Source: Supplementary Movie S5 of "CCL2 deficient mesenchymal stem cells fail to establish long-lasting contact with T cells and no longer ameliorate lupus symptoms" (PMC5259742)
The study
The authors inject MSCs into MRL.Fas lpr mice, which develop a lupus-like disease, and use time-lapse imaging in culture to study how MSCs and T cells from these mice behave together, including the role of chemokines made by the MSCs.

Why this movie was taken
It is the control for a test with human bone marrow MSCs; a companion movie uses human MSCs with one chemokine, CCL2, knocked down. MSCs were seeded in the left chamber and T cells purified from MRL.Fas lpr spleens in the right chamber of a culture-insert dish; after about 3 h the insert was removed, leaving a gap. Single panel, unstained cells in transmitted light (phase-contrast appearance), no fluorescent marker, 10x objective. One frame every 2 min for 6 h; the clock is printed at lower left. Scale bar 100 µm. It is not stated whether these control MSCs received a negative siRNA.

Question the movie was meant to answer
How are the T cells distributed over time when human MSCs are placed across a gap from them, and do they show any directional movement?

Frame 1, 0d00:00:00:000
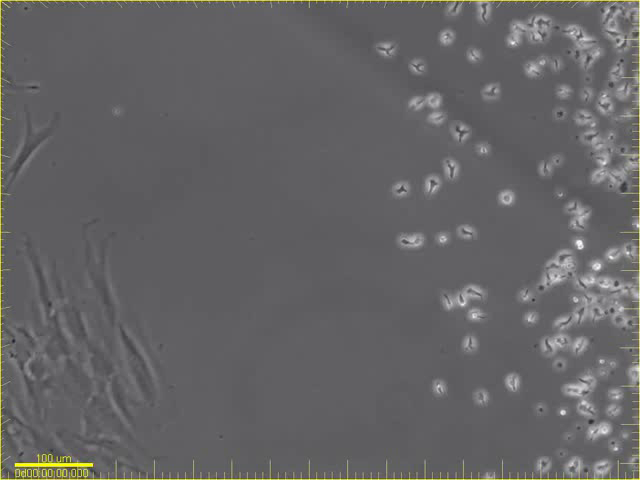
This culture sets two populations across a cell-free gap: human bone marrow MSCs, large adherent stromal cells, and T cells from spleens of lupus-prone MRL.Fas lpr mice. In other work, MSCs secrete chemokines such as CCL2, which T cells carrying the matching receptor (CCR2) can sense as a gradient; they polarise, with actin-driven protrusion in front and myosin contraction behind, and crawl up it. Drawing T cells close would let short-range MSC factors act on them. With CCL2 presumably intact here, the test is whether the T cells spread toward the MSCs, and whether they do so directionally or by random wandering.

At the start the populations are still apart. The MSCs are well spread, as long, thin spindles packed in a loosely aligned group, with a couple of separate cells above it. The T-cell side is densest and partly clumped far from the MSCs and thins to scattered single cells at the gap, roughly 350 µm from the nearest MSC spindles. Many of these cells are already elongated or Y-shaped rather than round, so they are probably attached and making protrusions, although their shapes point in various directions. Nothing marks them as T cells, so identity rests on the purification. One frame cannot show movement; this uneven distribution is the baseline.

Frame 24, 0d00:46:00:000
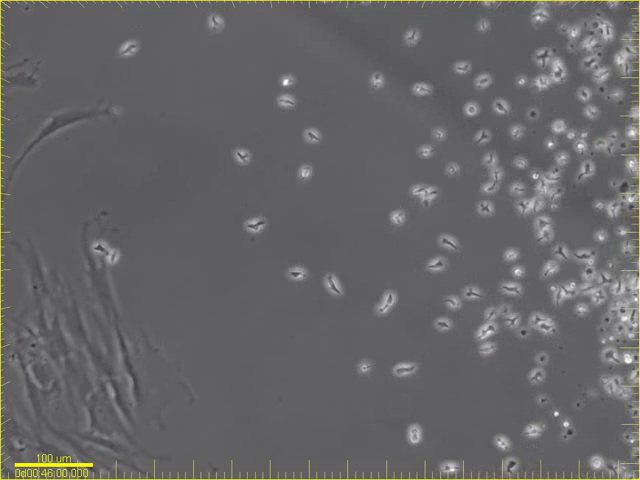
The T cells are now crawling across the gap, and the first have reached the MSCs. A leading pair appears to advance steadily toward them at roughly 10 µm/min, typical of amoeboid T cells, and by about 38 min at least one cell is on a process of the MSC group; two sit there at 46 min. More elongated cells follow, singly and spread out, while the far side stays crowded. Passive drift is unlikely, because dark specks and some round cells hold their place among the moving ones.

The advance suits chemotaxis to an MSC factor, possibly CCL2, but motile cells leaving a crowded area for empty space would also show net displacement this way. Body axes still point in many directions, so guidance, if present, is probably a bias on wandering. A T cell near the separate MSC's tip at 38 min is gone from there at 46 min, suggesting brief contact. That MSC meanwhile slowly lengthens its process into the gap.

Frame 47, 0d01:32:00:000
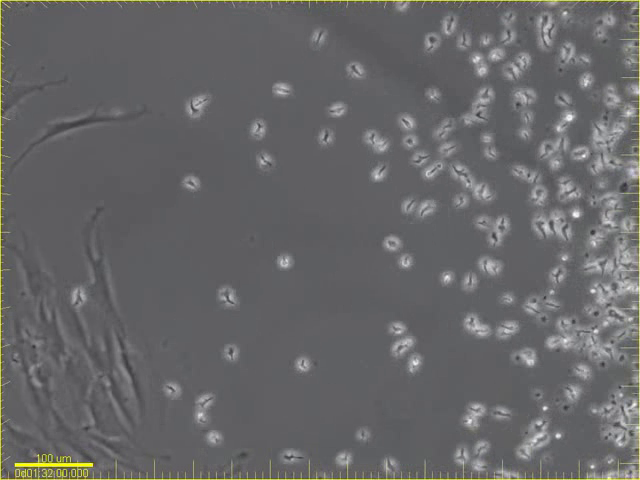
The T cells keep filling the gap, but they are not yet gathering on the MSCs. More cells now sit in the half nearer the stromal group, while the far side stays at least as crowded, probably because cells keep entering from beyond the field. This looks more like a population spreading from a dense source than a directed stream. One leading cell seems to crawl along the MSC border rather than into it, and the cells first seen above the separate MSC do not settle there.

The pair stays on the MSC process for nearly 30 min, hardly shifting, from about 40 to 68 min. One then crawls back into the gap at roughly 3 to 4 µm/min, while one cell remains on the process and is deeper in the group by 92 min. MSC contact therefore probably slows some T cells, which in open ground cover 6 to 7 µm/min, without trapping all of them. A weak CCL2 bias remains possible, but net spread alone cannot show it.

The separate MSC lengthens its process by roughly 40 µm, a slow mesenchymal extension.

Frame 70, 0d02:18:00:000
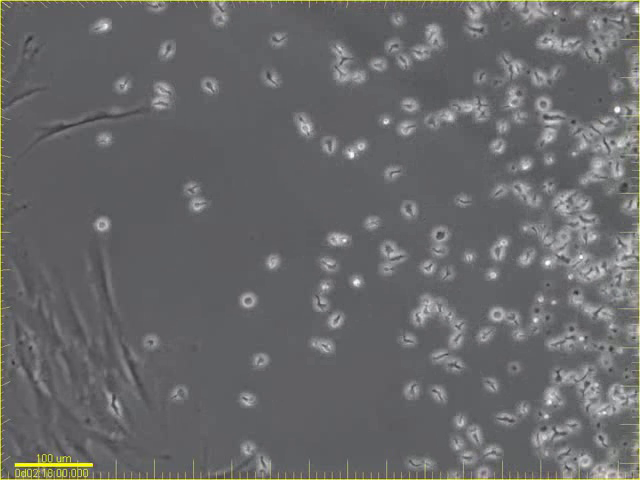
The T cells keep spreading by individual, turning paths, and contact with MSCs steers some of them without holding many. The cell that had rested on the MSC process now travels through the group: it crawls roughly 180 µm along the spindles in about 40 min, near 5 µm/min, then doubles back slightly. Following the MSCs' long axis suggests contact guidance, with the T cell using aligned cell bodies or matrix as a track.

Two T cells instead stop and become smooth and round: one in the gap from about 126 min, and one at the upper tip of the group's outermost process, where it arrives at 128 min and then stays put. Both share this shape and stillness, so the tip cell need not be held by the MSC; a pause or mitotic rounding could explain both.

Around the separate MSC, new arrivals touch its body or pass beyond it, and one or two cells stay near its tip from about 122 min to now. The far side remains crowded, so dispersal with a weak bias still fits better than strong chemotaxis.

The separate MSC's tip makes no lasting advance, while a process of the group retracts by about 40 µm.

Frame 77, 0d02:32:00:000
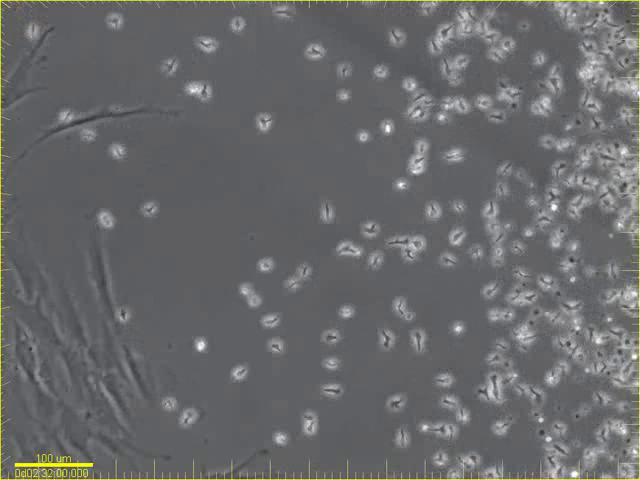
The T cells still wander as individuals, and touching an MSC does not commit them to staying. The cell inside the MSC group crawls back out within about 10 min and meets another T cell at its border, while a different cell creeps onto the group's edge at about 4 µm/min. Two T cells in the gap separate, one edging toward the MSCs and the other apparently turning away. Two more reach the separate MSC's body and crawl along it, so contact there is real but not clearly stable. With the far side still crowded, a weak bias on wandering remains the best reading.

The stationary round cell in the gap turns oval at 144 min and is two touching bodies by about 148 min, with no neighbour seen joining it: probably a T cell dividing, so proliferation may add a little to the spread. The round cell at the tip of the group's outermost process follows the same course about 6 min later, turning oval at 150 min and lengthening by 152 min, so its long stay there is probably mitosis more than capture by the MSC.

The separate MSC's tip resumes extending, by about 40 µm, so its earlier halt was only a pause.

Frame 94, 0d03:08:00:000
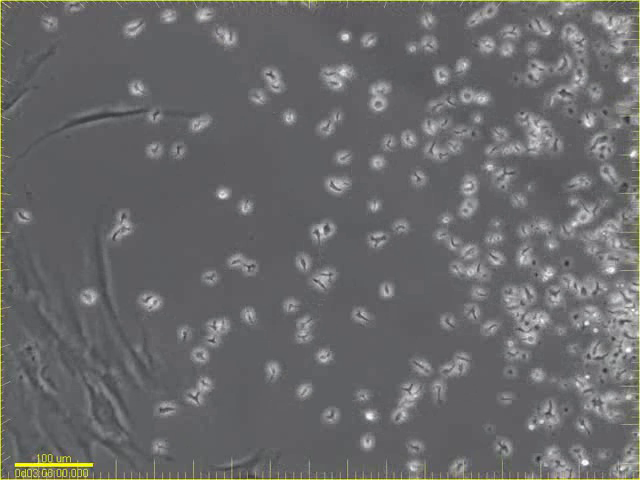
The T cells keep loading the gap and also multiply within it, and their contacts with MSCs turn over rather than build up. The half nearer the MSCs now holds about 40 cells instead of 30, yet density still falls steadily from the far side, as expected if a dense, motile population is spreading, with or without a weak chemokine bias.

The cell that had rounded up at the tip of the group's outermost process finishes dividing: it is lobed by about 156 min, is two elongated cells at 162 min, and these part and crawl on by 164 min. On the crowded side, another cell stays round from about 164 to 180 min and is a two-lobed body by 186 min, a further probable division. T cells therefore stop and detach their protrusions to divide, beside an MSC or far from one.

Around the separate MSC, the T cells on its body leave by about 174 min, and others then touch its distal process. At the main group, another cell stays among the spindles from 174 min on, moving little. So neither capture nor repulsion dominates. T cells also form small, changing clusters in the gap.

The separate MSC extends its process by another 20 to 30 µm.

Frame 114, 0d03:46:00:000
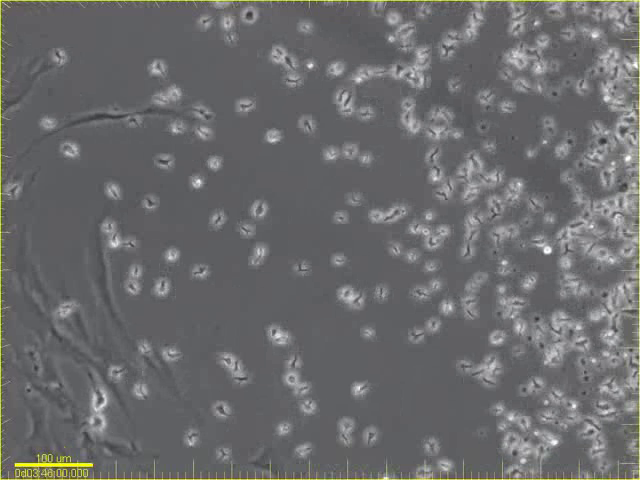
An MSC is dividing, so the stromal layer is proliferating while T cells arrive. One spindle in the main group has drawn in by about 200 min, is compact by 206 to 212 min, and has become two bodies by 218 min. This fits mitotic rounding and cytokinesis, in which the cell loosens its attachments. The daughters have not yet respread.

T cells divide too. The one lodged among the spindles is smooth, round and still from about 188 to 204 min, turns oval and lobed by 210 min, and lies as two bodies end to end by 220 min, so it was probably in mitosis, not captured by the MSCs. A cell out in the gap follows the same course, round from about 180 to 200 min and lobed by 206 min.

T cells are now becoming more numerous around the MSCs, a modest change from turnover alone. About nine, against four before, touch or lie close to the group's border, and numbers around the separate MSC nearly double, although individuals still come and go. The whole near half rises less, from roughly 44 to 58. Local attraction, adhesion or slowing at MSCs could all explain this, but so could chance. The crowded far side still argues against strong chemotaxis.

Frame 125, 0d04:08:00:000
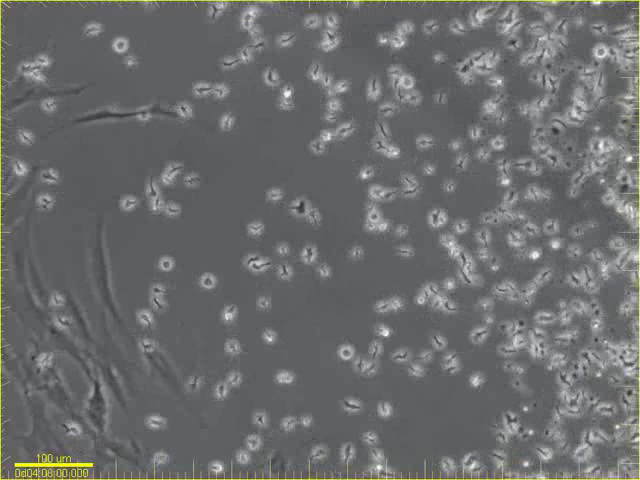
The T cells keep dispersing into the gap, but their apparent gathering at the MSCs does not last, so my earlier hint of local accumulation was probably turnover. The near half now holds about 65 to 70 T cells against 58, yet only about five remain along the main group's border instead of nine. The separate MSC also loses most of its neighbours, while a loose, changing cluster hovers in the space between the MSCs. A few more cells lie among the spindles, including a pair that is probably the two daughters seen there earlier. A persistent pull or strong adhesion should have kept cells at the MSCs; a weak chemokine bias is still possible.

T-cell proliferation adds to the rise: one cell near the upper border of the field stays round from about 222 min and is two-lobed at 244 to 248 min, and three others in the near half have rounded up and stopped by 248 min.

The MSC that rounded up loses its bright outline from about 234 min and becomes a dark, tapered body. This suits respreading after mitosis, although two daughters are no longer clearly separable. The separate MSC thickens and draws in its long processes, probably by actomyosin contraction or early rounding, while its neighbour pushes a process roughly 50 µm toward the gap.

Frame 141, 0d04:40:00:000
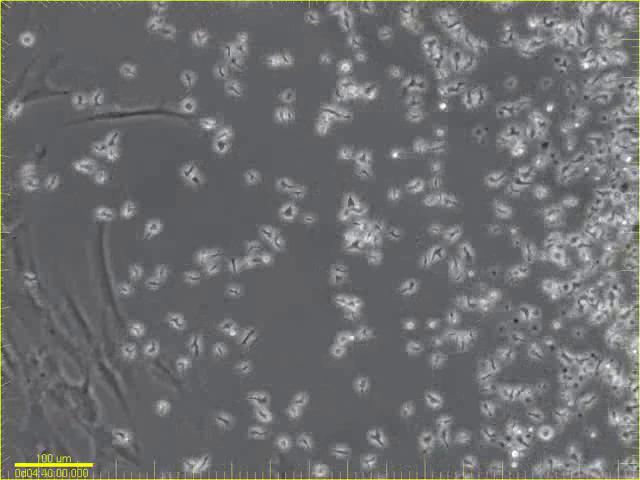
The T cells continue to disperse, and their numbers at the MSCs fluctuate rather than climb. The near half rises only slightly, to about 70 cells, and some eight or nine again lie along the main group's border after the dip to five. Meanwhile, cells among the spindles fall from about four or five to two, so invasion is reversible too. Loose clusters form and dissolve in the gap, probably as motile cells collide and briefly adhere, and the far side remains densest. This still fits dispersal with at most a weak bias; nothing here isolates a CCL2 effect.

Proliferation clearly contributes. Three T cells that had rounded up in the near half become two-lobed or paired between about 254 and 266 min, after roughly 15 to 20 min of stillness each, as expected for mitosis.

One spot stands out: a T cell occupies the separate MSC's gap-facing tip whenever this stretch is sampled. Visitors change until about 270 min, but from about 274 min a single smooth, round cell stays there. MSC adhesion could hold it, yet it has the same shape and stillness as the dividing cells.

The separate MSC thins back into a long, smooth spindle, so my suggestion of early rounding was wrong; its thickening was probably a transient contraction. The previously rounded MSC flattens further, supporting post-mitotic respreading.

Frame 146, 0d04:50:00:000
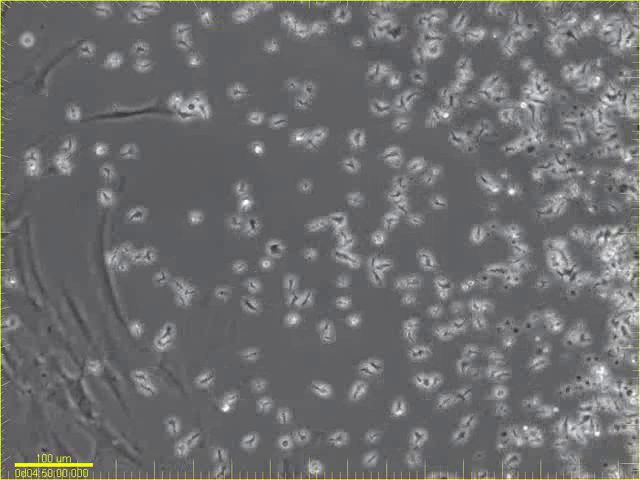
The T cells keep reshuffling, with a small rise to roughly 75 in the near half, so turnover still dominates near the MSCs. A tight cluster in mid-gap breaks into single cells within about 6 min, which suggests weak, collision-based adhesion rather than a stable aggregate.

Contact at the separate MSC's gap-facing tip is longer-lived: the same smooth, round T cell holds its spot throughout these 10 min, now about 16 min in all, and by 290 min others crowd around it. Local adhesion or a short-range MSC cue could explain this, but earlier T cells that stayed this round for 15 to 20 min went on to divide, so mitotic rounding is at least as likely. Several T cells also collect beside the main group's outermost spindle, but others leave its tip. The crowded far side persists, so these local contacts do not establish a CCL2-guided stream.

The separate MSC's far end shows little lasting change, while the MSC above it changes from a fan to a single curved spindle, probably by withdrawing one process as another takes over.

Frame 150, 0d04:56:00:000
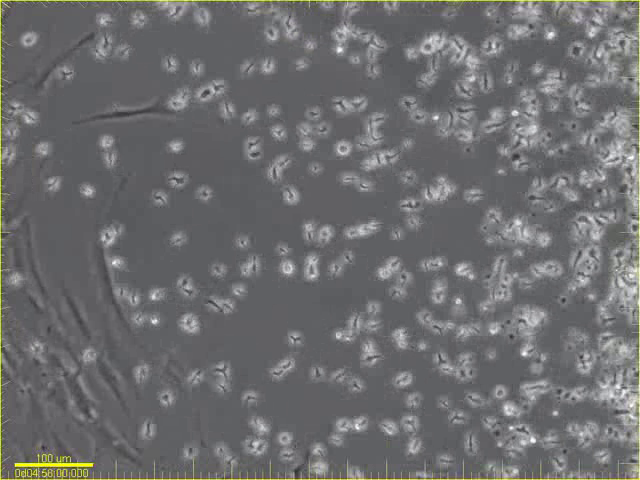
The T cells loosen their grip on the separate MSC. Most of the group crowding its gap-facing tip breaks up within 6 min, and the visitor at its far end leaves. Two T-cell bodies in close contact remain at the tip, where the round cell had been. Crowding hides the moment of change, but the pair looks like the daughters of earlier rounded cells, so that round cell probably divided there; its long stay says little about adhesion to the MSC.

Contact still shapes movement. One T cell appears to crawl from the end of the main group's outermost spindle along its border, about 50 µm at roughly 8 µm/min, slowing at the end. This supports contact guidance, now on an edge facing the gap. Another moves among the spindles at a similar speed, toward the gap rather than deeper, while others line the border.

The far side stays dense, so a CCL2-guided stream is still not evident. The upper MSC extends its tip by about 20 µm.

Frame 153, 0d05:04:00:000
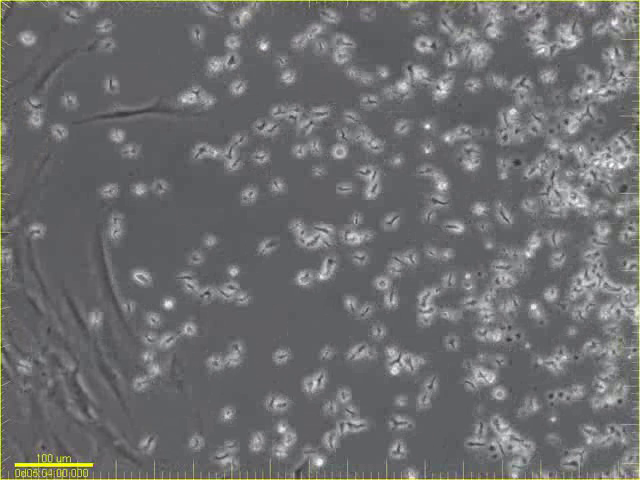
The T cells keep exchanging places along the MSCs rather than collecting there. They briefly line the outermost spindle of the main group in a row of about eight at 302 min, and two minutes later the row has loosened, with some cells standing off the border. Brief adhesion or contact guidance explains this better than capture.

At the separate MSC's gap-facing tip, the touching pair lingers to about 302 min with another T cell beside it, then shifts off the tip by 304 min; if these are daughter cells, they are repolarising and moving away after division. One T cell inside the main group lingers at first, then crawls about 40 µm along the spindles in the last 4 min, toward the group's upper edge, while another shifts deeper. MSC contact therefore sets a track but no shared direction.

In mid-gap, T cells join into loose chains, while near-half numbers show no clear rise and the far side stays densest. Weak chemotaxis remains possible but unproven. The upper MSC's tip bends and may be withdrawing slightly.

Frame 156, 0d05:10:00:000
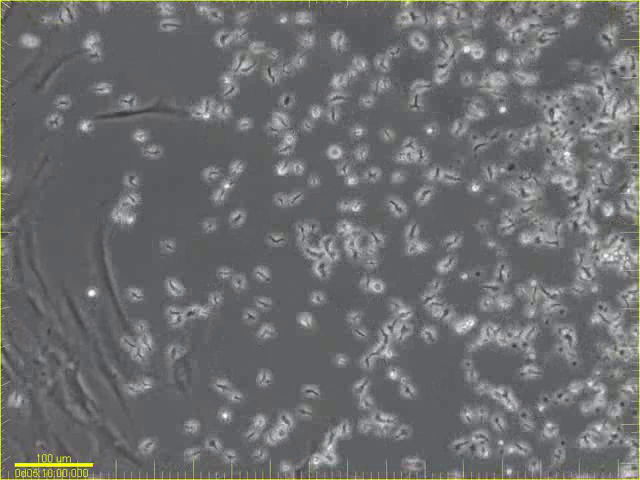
The T cells now pile up at the upper tip of the main group's outermost spindle, from two to a cluster of about four, as cells hovering just off it at 304 min move in. Arrivals from a few tens of micrometres away suit a short-range MSC cue, contact with tip or neighbours, or chance. The separate MSC's gap-facing tip also gains a small, reshuffling T-cell group by 310 min, so tips are recurring meeting places.

Inside the group, a T cell creeps about 25 to 30 µm along the spindles by 308 min; at 310 min a bright, round cell occupies its place, probably the same cell losing its polarity and loosening its grip. A dark, nearly halo-free body appears within a faint spread cell at the gap's edge at 306 to 308 min, and a haloed T cell sits just above it at 310 min, so a T cell may have slipped underneath.

The mid-gap T cells form larger, looser clusters, while the far side stays densest and near-half numbers do not clearly rise. The separate MSC's far end retracts about 20 µm over these 6 min.

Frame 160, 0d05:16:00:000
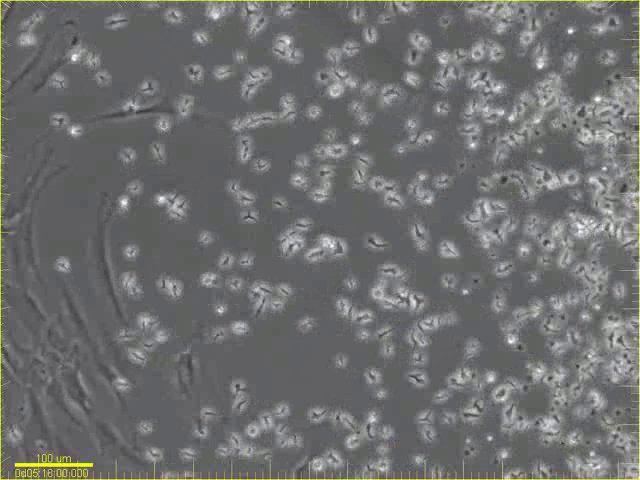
The T-cell gathering at the upper tip of the main group's outermost spindle does not last: about four cells fall to two or three within 2 to 4 min, with a small clump later lying in the gap nearby. The separate MSC also keeps only about one T cell at its gap-facing tip, while others move onto or beside its body. Tips therefore look like transient meeting places rather than traps. A faint, fine process becomes visible beyond that tip, either newly extended or previously covered by T cells.

The rounded T cell inside the group dims, then crawls roughly 40 µm deeper, mostly after 314 min, so its loss of polarity was a brief pause.

The dark body at the gap's edge persists and spans about 60 µm, too long for one T cell; the spread cell itself has probably thickened, weakening my suggestion of a T cell slipping underneath.

Mid-gap clusters keep breaking and reforming, and the far side stays densest, which still fits dispersal with at most a weak chemokine bias.

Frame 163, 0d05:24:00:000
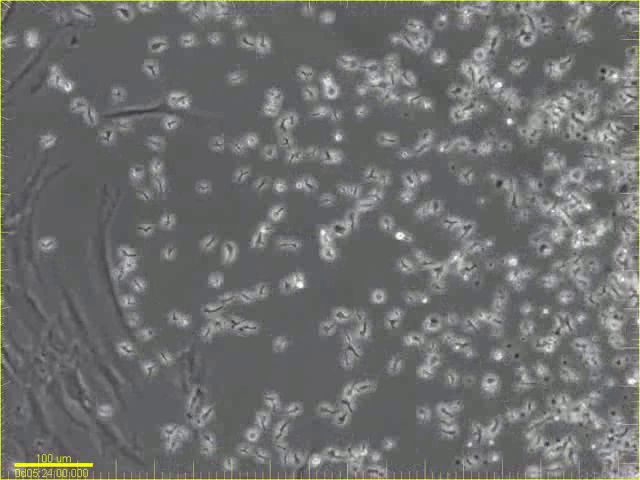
The T cells line the MSC border again without settling there. About seven now string along the main group's outermost spindle, much like the brief row at 302 min, while its upper tip, crowded at 310 min, is bare and a loose group stands some 35 µm off. Recurring loss and return suit brief adhesion or contact guidance, with no lasting hold.

The separate MSC's gap-facing tip looks empty at 322 min and carries a T cell again at 324 min, so successive visitors fit better than lasting capture. That MSC's far end stays drawn in, with at most another 10 µm of retraction.

Inside the group, one T cell crawls about 30 µm, rounds briefly at 322 min, then elongates; another edges in and partly doubles back. The spread cell at the gap's edge loses its dark profile by 324 min, probably flattening again.

Gap chains reshuffle, near-half numbers do not clearly rise and the far side stays densest, so strong chemotaxis remains unsupported.

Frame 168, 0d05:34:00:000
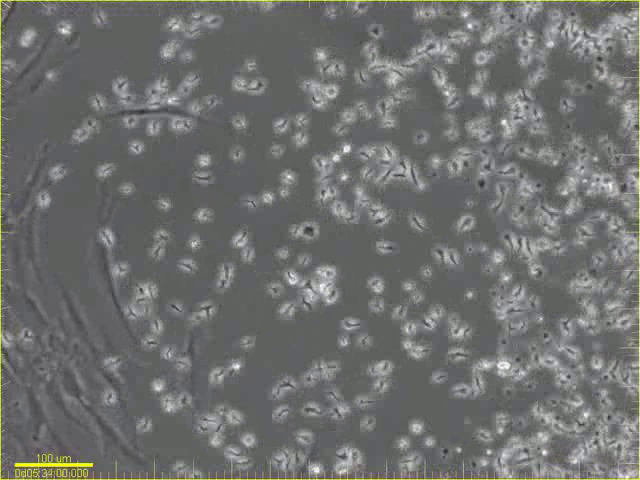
The T cells gather around the separate MSC again, this time along its body more than at its tip. From about six beside it, numbers dip slightly, then climb from 330 min to roughly ten on both flanks. This weakens the idea that tips are special: the whole MSC may offer brief adhesion or a short-range cue, although T-cell crowding or chance could do the same. The MSC itself bows slightly, probably a small contractile adjustment.

Along the main group's outermost spindle, one T cell appears to hold the same spot from 326 to 334 min while others regroup farther along, so some contacts last several minutes. Within the group, another crawls about 55 µm along the spindles toward the upper edge, again following the MSC axis, while one near the lower end barely shifts.

In mid-gap, small groups merge into a cluster of about eight to ten. After holding steady for some 25 min, the near half gains T cells again, by roughly a tenth to a sixth, but these spread through it instead of collecting only at the MSCs, and the far side stays densest. That is renewed dispersal, not evidence of long-range chemotaxis.

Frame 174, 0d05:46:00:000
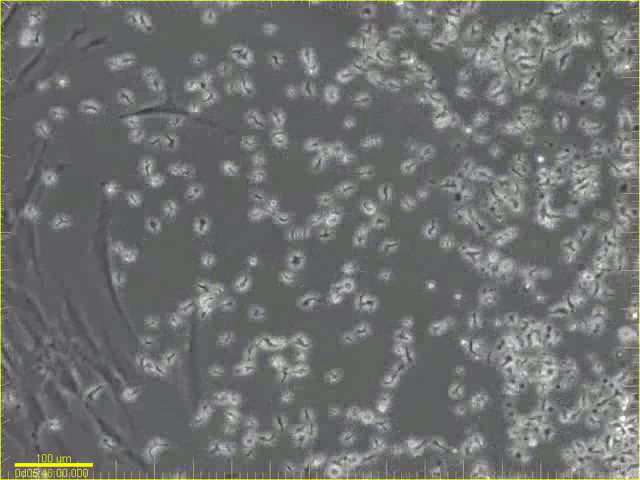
The T cells let go of the separate MSC again: the roughly ten along its flanks at 334 min thin out mainly after 340 min, leaving about four or five by 346 min. Its whole-body hold is therefore as temporary as its tip contacts. Meanwhile T cells gather at the upper end of the faint spread cell at the gap's edge, first as a loose chain, then as a clump of about six by 344 to 346 min. Brief adhesion, a short-range cue or T-cell crowding could explain this shifting meeting place, and it is too local to indicate a long-range gradient.

The row on the main group's outermost spindle also thins, while a few T cells lie among its lower spindles. The mid-gap cluster falls apart within about 4 min and new chains form, again suggesting weak T-cell adhesion. Near-half numbers keep their recent gain and edge up slightly, while the far side stays densest, still favouring dispersal with at most a weak bias.

The upper MSC appears to extend a process some 30 µm toward the gap.

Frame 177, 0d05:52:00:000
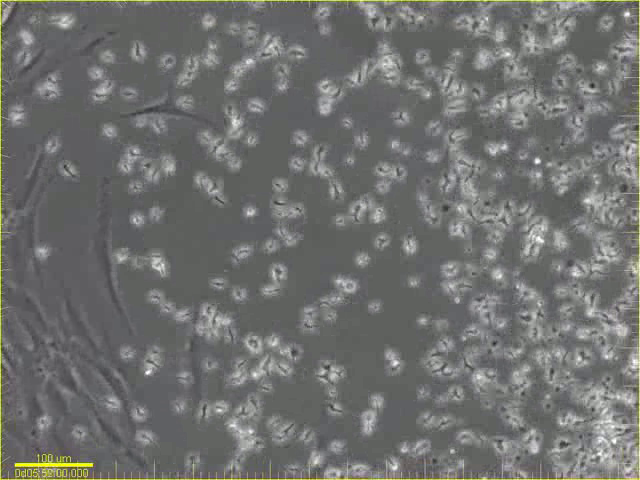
The T cells on the crowded side now come apart and spread into the gap. Dense clumps there loosen into a more even scatter, and by 350 min cells occupy ground near the lower part of the field that was largely bare at 346 min, so the crowded margin shifts up to about 100 µm toward the MSCs. This is clump break-up and random crawling down a density gradient; a CCL2 bias could add to it, but it is not needed.

At the separate MSC, T cells regroup around the gap-facing tip from 350 min, after thinning out at 346 min. The clump at the upper end of the faint spread cell outlasts most others, remaining through 352 min, although its members reshuffle. The main group's outermost spindle instead loses the T cell at its upper tip and keeps few along its side.

The separate MSC sprouts a short third process, roughly 20 µm long and clear by 350 min, and its body becomes triangular, probably through a new actin-driven protrusion.

